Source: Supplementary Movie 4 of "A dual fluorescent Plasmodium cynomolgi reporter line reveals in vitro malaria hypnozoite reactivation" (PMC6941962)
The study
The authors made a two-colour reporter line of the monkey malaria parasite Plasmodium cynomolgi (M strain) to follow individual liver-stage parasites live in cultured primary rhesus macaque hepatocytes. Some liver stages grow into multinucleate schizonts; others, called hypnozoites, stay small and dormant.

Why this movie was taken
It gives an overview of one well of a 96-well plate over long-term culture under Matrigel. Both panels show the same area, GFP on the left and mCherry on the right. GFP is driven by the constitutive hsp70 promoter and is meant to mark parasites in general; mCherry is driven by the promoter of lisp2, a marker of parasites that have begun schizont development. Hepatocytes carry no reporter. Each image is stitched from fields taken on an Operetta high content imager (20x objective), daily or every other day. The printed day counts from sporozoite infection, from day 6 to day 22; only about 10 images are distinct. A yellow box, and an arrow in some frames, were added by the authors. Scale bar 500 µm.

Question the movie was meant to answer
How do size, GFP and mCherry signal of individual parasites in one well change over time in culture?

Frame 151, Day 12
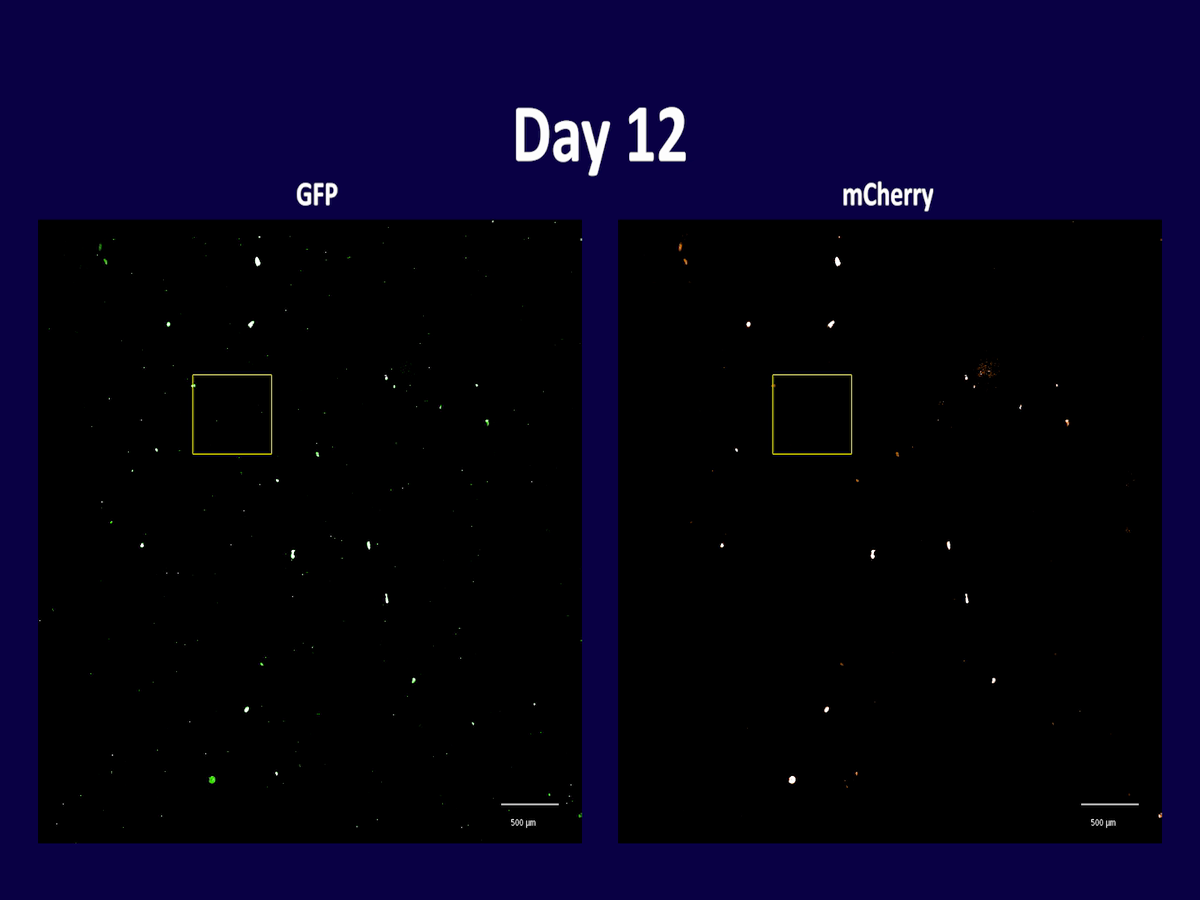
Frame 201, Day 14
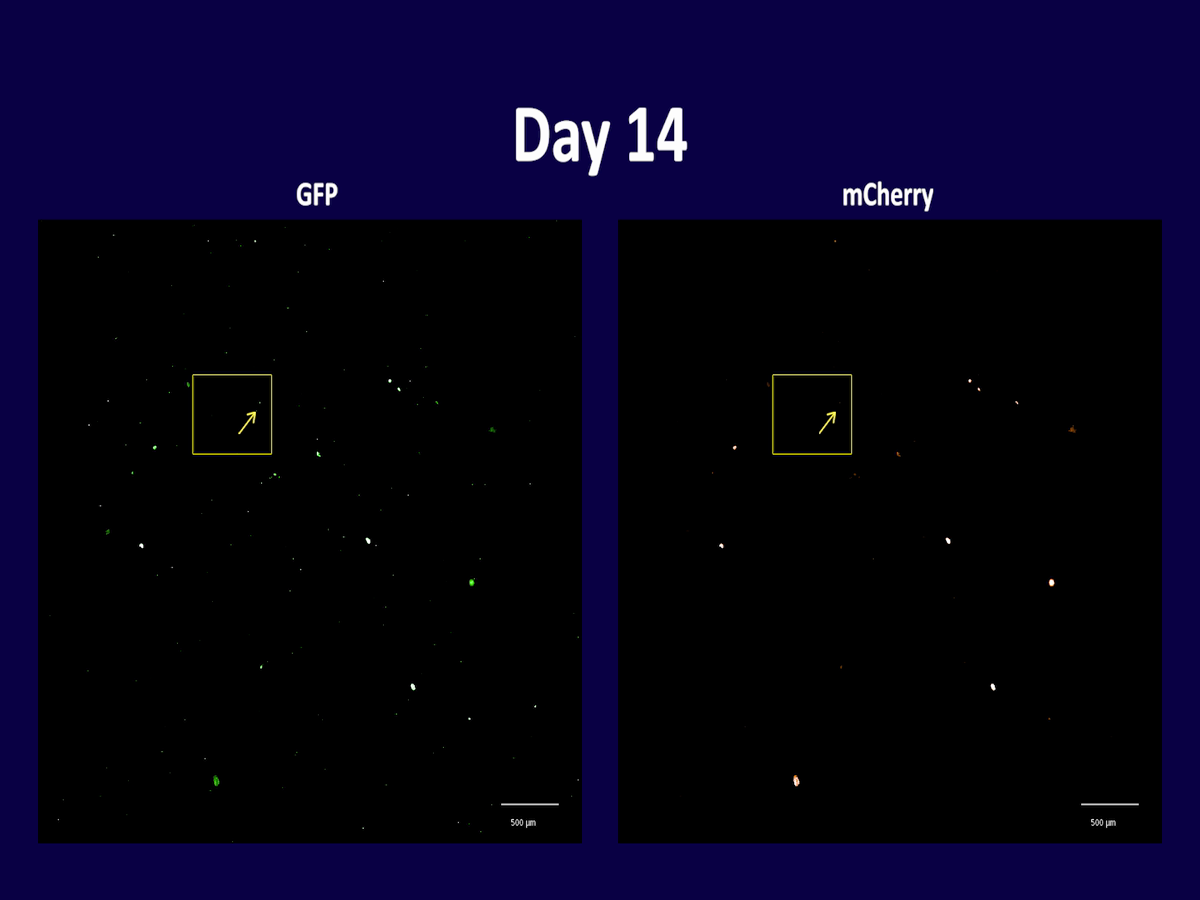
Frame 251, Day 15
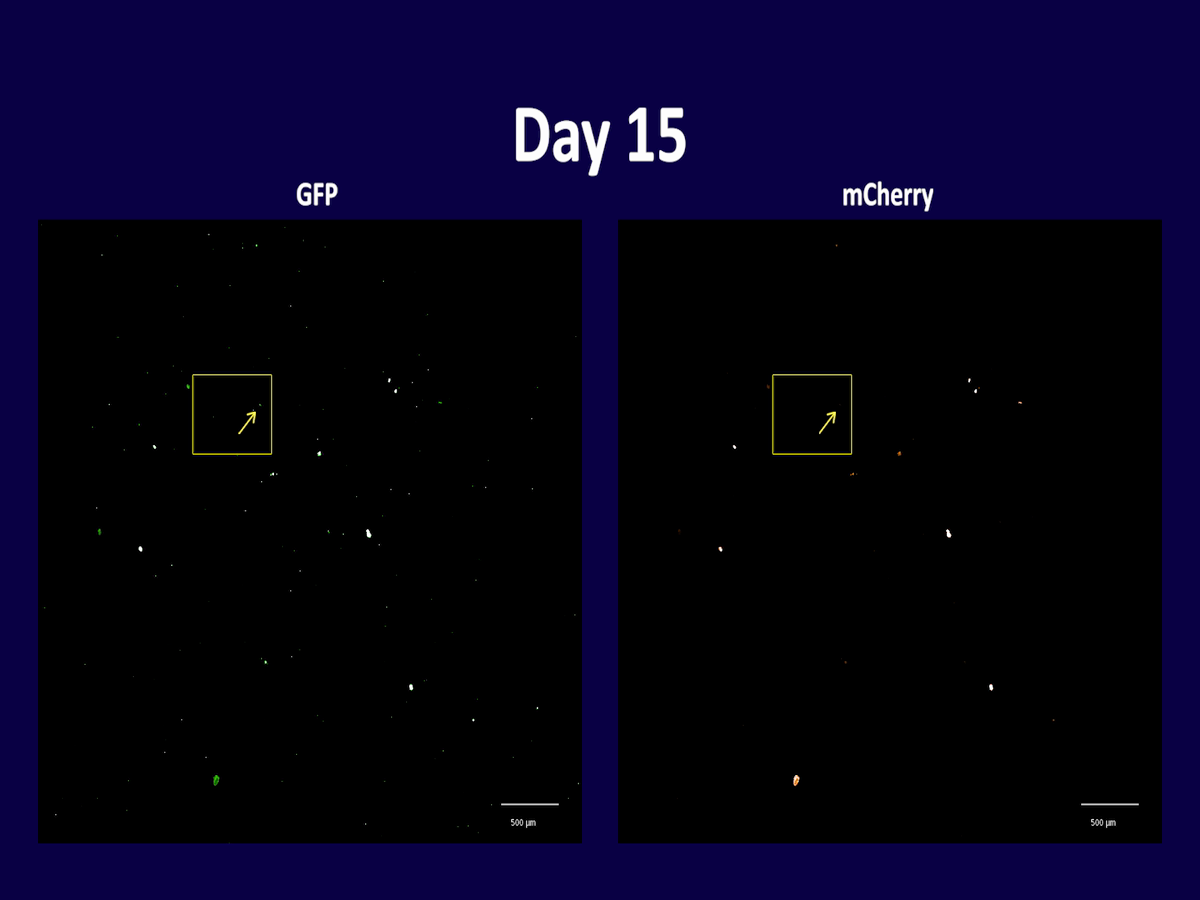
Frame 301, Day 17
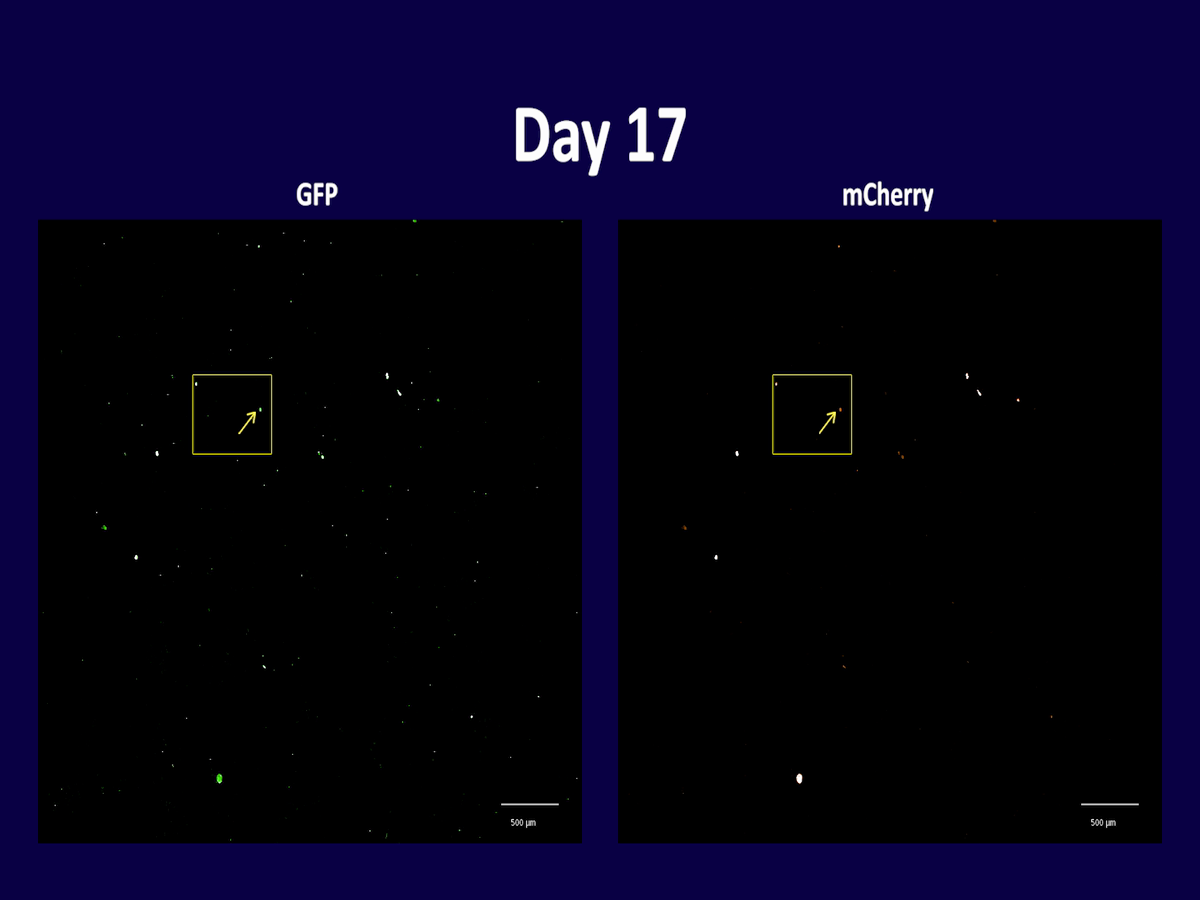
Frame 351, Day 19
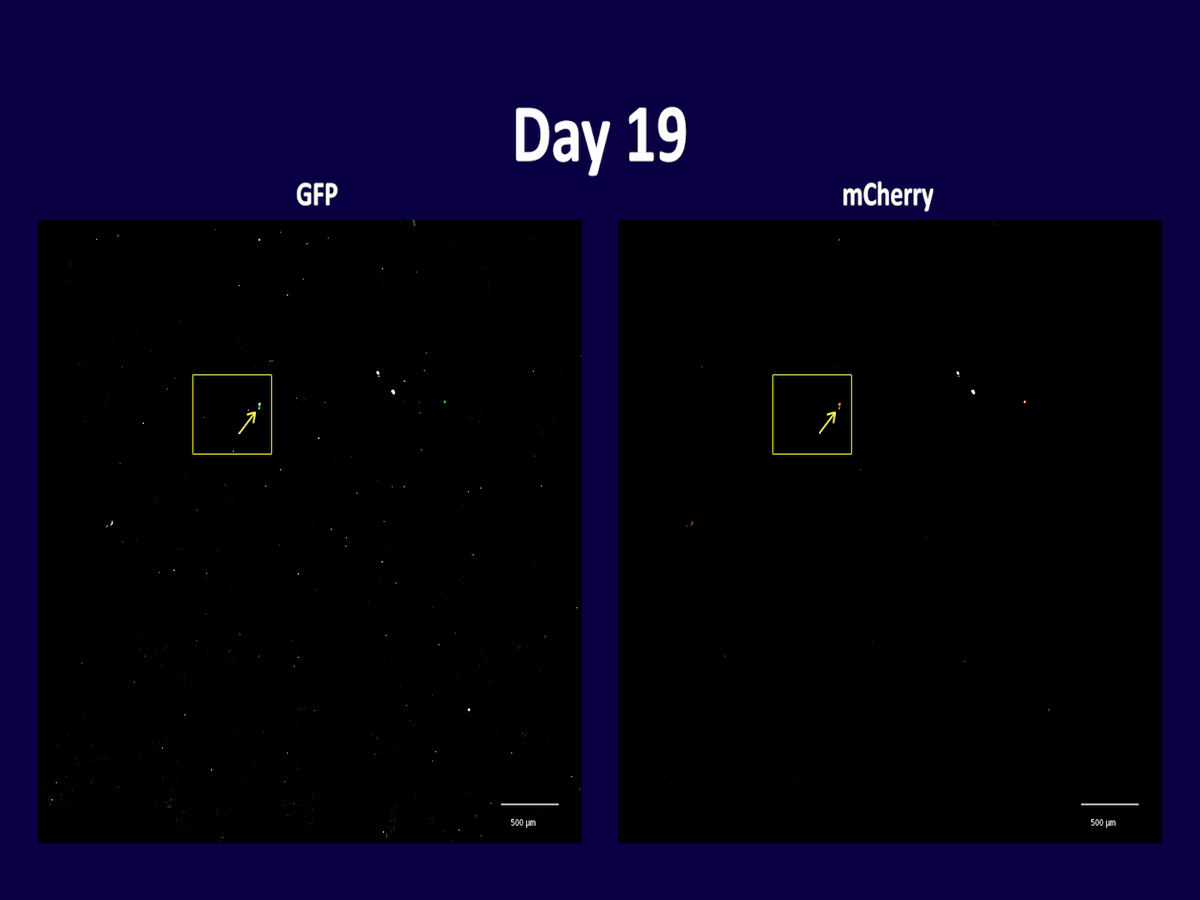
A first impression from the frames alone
Late-growing parasites enlarge more slowly and stay smaller than the first-wave schizonts. Seen: many first-wave parasites went from points at day 6 to large, double-positive bodies by days 8–10, and most were gone by day 12. The arrowed parasite grew over about five days from day 17 and still looks smaller at day 22 than the largest day 10 schizonts. The pair right of the box stayed visible from about days 10–12 to days 19–22 without matching them. Inference: the growth programme may be slower when it starts late, because the ageing hepatocyte supplies less, because reactivation is intrinsically slower than direct schizogony, or because only slow growers are left to be seen late. The last is a survivor effect and must be excluded first.

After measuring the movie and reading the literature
Late malaria liver parasites are not clearly slower
In this one well, 11 of 13 parasites glowing red at day 17 had already switched on by day 10 and so were lingering first-wave parasites, while the single dormant parasite seen waking up grew within the range of the first wave.

The reader proposed that liver-stage parasites that start growing late enlarge more slowly and stay smaller than the first wave. The decisive test, many late starters in many wells and in pre-aged hepatocytes, cannot be run: this movie has one confirmed late starter in one well. What follows is limited to that well.

The bare sighting holds. The arrowed parasite, a hypnozoite that woke up, reaches 19-22 px by days 20-22, while the largest day-10 schizonts reach 50-57 px. But those are the extreme of the first wave. Among 36 parasites first detected at day 8, median peak area is 19 px. Aligned to first appearance, the arrowed parasite is at percentile 67, then 52, and 56 at its peak; a stricter threshold gives 53, 27 and 47. Its rate, 0.235 per day in log area, is below the first-wave median of 0.34 but inside the range.

The other late bodies are mostly not late starters. Of 13 mCherry-positive parasites at day 17, 11 trace back to mCherry signal by day 10, one is the arrowed hypnozoite and one at the field edge cannot be traced; at day 22 it is 3 of 4. Two traces are weak. The pair right of the box belongs to the 11: one plateaus and vanishes, one enlarges slowly from day 8 to day 22. Another lingering body is as large as any first-wave schizont. Parasites persisting to day 14 were already small at day 8 (median 5 versus 12.5 px; n=9 and 20; p=0.0015; p=0.067 at the higher threshold), the survivor effect the reader warned of. Their slower early rate, however, reverses with threshold. Why they linger is untested.

The source paper covers this. It states that most day-15 schizonts were present at day 10, plots three activated hypnozoites against five primary schizonts (Fig. 4c) and concludes that speed appears similar. One of three activated parasites exceeds every plotted primary, so 'stay smaller' fails. By eye the curves overlap from 600 to 1290 µm²; over a longer span the one measurable activated parasite takes about 4.5 days against 2.0-3.6, which favours the reader. The axis leaves out day 18, steepening the activated rise. A slowing up to two-fold is neither shown nor excluded. The reviews do not raise it. The nearest outside study meets the same confound in P. vivax and removes slow primaries with a drug.

Verdict: survivorship and lingering primary schizonts (about 75%), already in the source paper.

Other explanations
1. A genuine modest slowing of reactivated parasites, from host age or an intrinsic programme (about 20%). For: arrowed rate 0.235/d versus median 0.34/d; in Fig. 4c read by eye, 235 to 1290 µm² takes about 4.5 d for the one measurable activated parasite against 2.0, 2.0 and 3.6 d for three primaries. Against: 600 to 1290 µm² takes 1.4-2.0 d activated (n=3) and 0.9-2.3 d primary (n=4), overlapping; 1 of 3 activated parasites (about 3350 µm²) exceeds the largest plotted primary (about 3010). The needed test, pre-aged hepatocytes, cannot be run.

2. Display saturation inflates the first wave (contributes; about 15% as the main cause). For: 69% saturated at day 10. Against: the largest bodies remain larger at threshold 120.

3. Arrest or death rather than slow growth: fits the upper parasite of the pair (plateau, then gone) and a parasite held at 6-9 px from day 12 to 22; does not fit the lower one, which keeps enlarging, or the arrowed one, whose match in Fig. 4a the authors describe as budding merosomes.

4. Photodamage (about 5%): Methods report no size or number difference after five imagings to day 10; untested later.

5. Changing exposure: unlikely, acquisition times were constant.

The percentages overlap because causes can act together.

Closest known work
Nearest: PMC6941962 (source, opened): same parasites, same comparison, concludes similar speed and reports lingering primary schizonts. Left as new: only the per-parasite count in this movie (11 of 13), the survivor size bias, and the Fig. 4c axis remark; none is a new biological finding.

PMC9418049 (opened, passages): P. vivax in human-liver-chimeric mice; secondary schizonts at days 12-49 that also increase in size; a PI4K inhibitor used to exclude slow-growing or arrested primary schizonts. Same confound; fixed sections, so no per-parasite rates.

PMC6542585 (opened, passages): LISP2-positive P. cynomolgi forms at days 13-21, inferred reactivated after drug washout; no growth-rate comparison in the passages read.

PMC13684774 (preprint, opened, passages): P. vivax secondary schizonts at day 17; day-7 schizont size varies with hepatocyte donor; no onset-aligned rates in the passages read.

PMC9539820 (opened, passages): P. vivax schizont growth by isolate and donor lot; no primary-versus-secondary comparison in the passages read.

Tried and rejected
Global registration: phase-correlation error 0.96-0.99, not relied on. Nearest-neighbour linking split or swapped several late tracks (lower member of the pair at day 15; tracks seeming to start at day 15-19), so six late bodies were re-traced by eye in both channels. The claim that only one late starter exists was checked this way: 1 edge body of 13 stays unresolved. The slower early rate of survivors was dropped because it reverses at threshold 120. Summed mCherry around the arrowed parasite was rejected (saturation, nearby box line). First-wave growth from day 6 was not used because almost no mCherry exceeds threshold then. One script returned nothing, rerun as a check.

